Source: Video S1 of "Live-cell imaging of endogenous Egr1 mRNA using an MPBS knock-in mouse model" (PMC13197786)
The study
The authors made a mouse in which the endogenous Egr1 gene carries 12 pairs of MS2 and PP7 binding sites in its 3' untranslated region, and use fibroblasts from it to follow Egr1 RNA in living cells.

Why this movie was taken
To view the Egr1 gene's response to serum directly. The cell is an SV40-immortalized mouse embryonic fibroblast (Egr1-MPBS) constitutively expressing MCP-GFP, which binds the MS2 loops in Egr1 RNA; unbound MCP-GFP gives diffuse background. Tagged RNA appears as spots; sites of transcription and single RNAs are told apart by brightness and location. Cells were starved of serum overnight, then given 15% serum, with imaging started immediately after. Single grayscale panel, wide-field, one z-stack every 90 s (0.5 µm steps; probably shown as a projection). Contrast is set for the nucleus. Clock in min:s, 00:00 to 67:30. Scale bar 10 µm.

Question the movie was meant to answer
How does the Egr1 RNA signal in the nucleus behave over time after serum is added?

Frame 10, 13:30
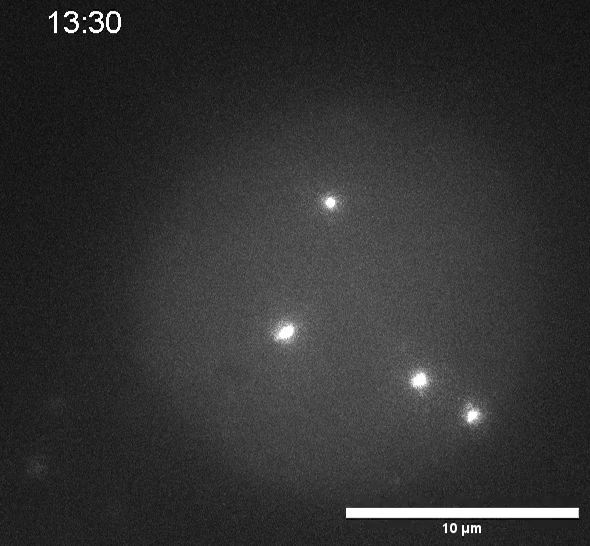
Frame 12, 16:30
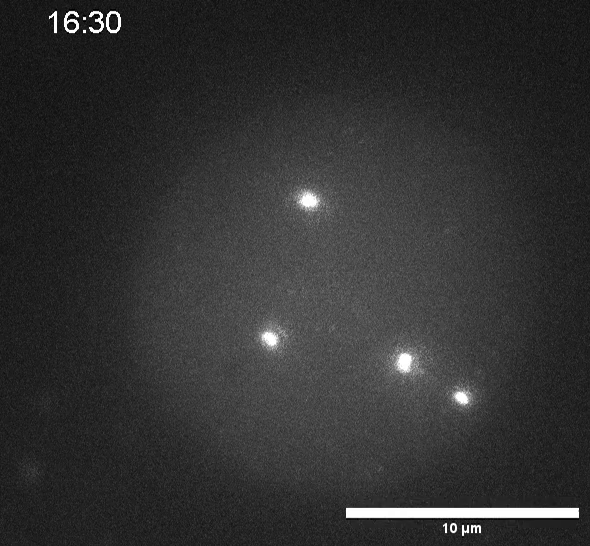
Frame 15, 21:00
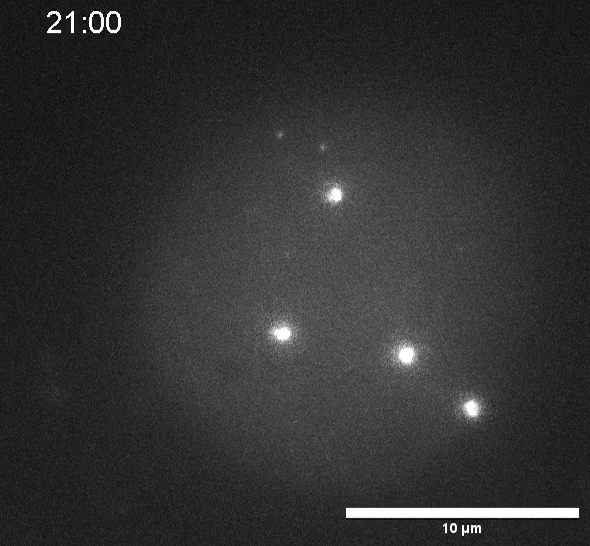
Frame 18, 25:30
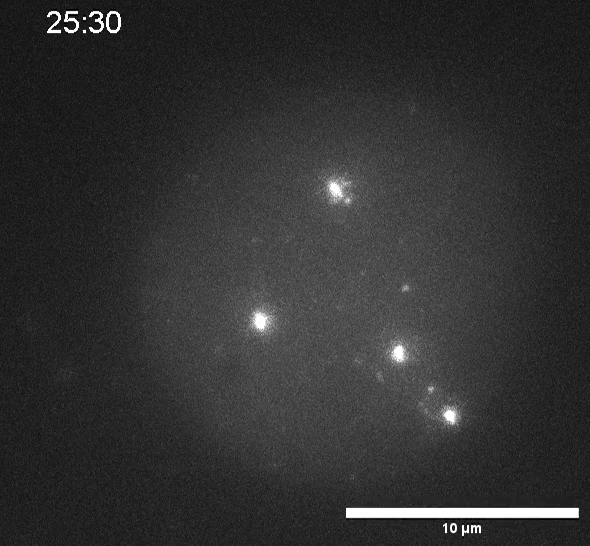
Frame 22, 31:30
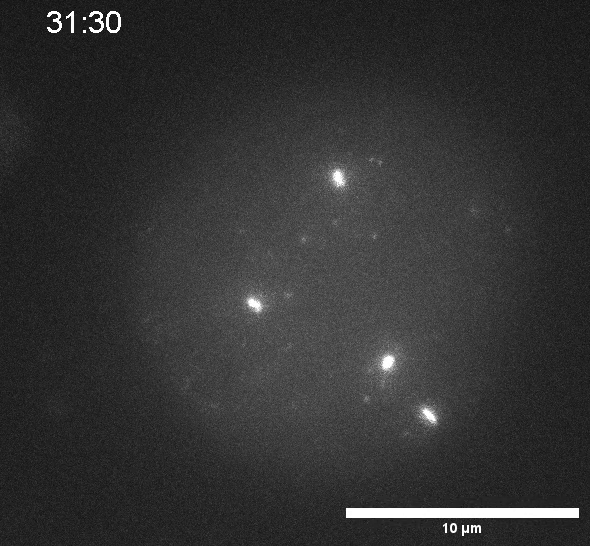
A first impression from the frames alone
Visible release of Egr1 RNA lags its accumulation at the genes by roughly 10–15 minutes. Frames: the sites are already bright by 09:00–13:30, yet only a few particles are seen until about 21:00. From 25:30 particles become common around several sites as the sites fall. Established knowledge: with loops in the 3′ UTR, a nascent RNA is labelled only near the end of its synthesis, so a large site load implies many almost finished or finished RNAs. Inference: a step after elongation (cleavage, splicing, packaging or escape from a local RNA-rich zone) may limit release early in the response and ease later. Alternatively, early RNAs may move too fast to see, or site glare may hide nearby ones.

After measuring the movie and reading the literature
Egr1 RNA leaves its gene minutes after accumulating
In the one cell that could be measured, Egr1 RNA piled up at all four gene copies within about 12 minutes of adding serum, but separate RNA particles became common in the nucleus only at about 25 minutes, so RNA seems to linger at its gene for several minutes; why it lingers is untested.

First, what is missing. One cell carries the whole time course (1 of 1 readable; Video S2 is uninformative). No test of cause was possible: nothing marks finished RNA or blocks initiation. The model comparison did not favour my preferred reading over the first reader's.

What is seen. Serum turns on all four Egr1 copies of this nucleus at about 5-6 min, and the sites reach half their peak at 10.5-12 min. Separate nuclear particles average about one per frame until 13.5 min, five at 15-22.5 min and fourteen at 27-43.5 min, with a half-rise of 25.5 min. All 16 detection settings keep this order, and so does a threshold that follows the fading of the nucleus. Planted spots are found equally well early and late, with a modest loss close to sites. Two limits stand: the first particles appear at 10:30-15:00, so release is a ramp, and nothing within 0.8 um of a saturated site can be counted. One of four sites, site 2, gains visible neighbours later than the others.

What is inferred. Constant, memoryless release fits worse than a fixed delay of 6-9 min in four of four treatments of the data, though only weakly when the site signal alone is corrected for fading. A release rate that rises near 24 min fits slightly better than the delay in three of four. Both say RNA lingers for minutes; they differ on whether release eases. I lean to a constant dwell because it needs no extra event, at about 45%. Slow elongation, 3' processing, splicing or slow diffusion near the gene could each be the cause.

That early RNAs are too fast to see is unlikely: nuclear Egr1 RNA is mostly stationary and exposures last 150 ms, and fixed cells, including untagged ones, show few nuclear RNAs at 15 min.

What is known. The source paper reports the population fact: alleles active and transcripts scarce at 15 min, nuclear RNA accumulating by 30 min. Its mean onset of 13 min leaves that sample ambiguous, and it draws no lag. Retention at the gene is known for beta-globin, about 2 min, and as a slow zone around genes. Left as new are the single-cell timing and a possibly longer dwell.

Verdict: a real lag in one cell, partly in the paper, of a known kind, with its mechanism open.

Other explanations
1. Release limited early and easing near 24 min (first reader): fits as well or slightly better than a fixed dwell, with one more parameter; sites 1-3 of 4 fall around that time. About 25%.
2. Simple build-up of nuclear RNA (lifetime 7.5-9.8 min) with constant memoryless release: predicts 2.4 early (1.2 seen) and 9.5 late (14 seen); worse in 4 of 4 treatments but only by 5 in one. About 15%.
3. Early RNAs move too fast to see: exposure 150 ms, nuclear D 0.041-0.051 um2/s with about 58% stationary, so blur is under 0.2 um (inference). Trackable RNAs are a biased sample, and early RNAs were not tracked. smFISH on fixed cells also finds few nuclear RNAs at 15 min. About 8%.
4. Glare, bleaching or focus: about 3% for far particles; glare remains a true limit within 0.8 um.
5. Early RNAs exported at once: cytoplasm not readable in the movie; smFISH cytoplasmic counts at 15 min are low. About 4%.

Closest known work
Nearest: PMC13197786 (source, opened): same gene and cells; sites active at 15 min, nuclear RNA by 30 min in fixed populations. Left as new: timing inside one living cell (half-rise 12 against 25.5 min) and the inferred dwell.
PMC4210818, Coulon 2014 (opened, passages): live beta-globin RNA is held at the site, mean 3' end dwell about 116 s, 166 s with a U2AF1 mutation. Same kind of retention; different gene, steady expression, and a dwell several times shorter than inferred here.
PMC10997330, Cote 2024 (opened, passages): finished RNAs linger in a slow-moving zone about 0.3 um wide round the gene. Possible mechanism; no Egr1 induction lag in the passages read.
PMC10068322, PMC5749165 (abstracts only): 3' cleavage and PCF11 affect release from chromatin; candidate mechanisms only.

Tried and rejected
Glare, sensitivity, noise and false positives as causes (planted spots, inverted images, 16 threshold and radius settings). Fading as cause: threshold tracking the nuclear signal keeps the lag. Constant against easing release: not separable. Per-allele timing: counts too small, and site 2 disagrees with the other three. Video S2 as replicate: not usable. Absolute site counts from the movie: saturated, so Fig. 4C used. A rough mass balance from Fig. 3 (order 10 min dwell) mixes one bright cell with population means and is not relied on. Nine literature searches found no other paper with an Egr1 release lag; this covers only open papers matched by title and abstract.

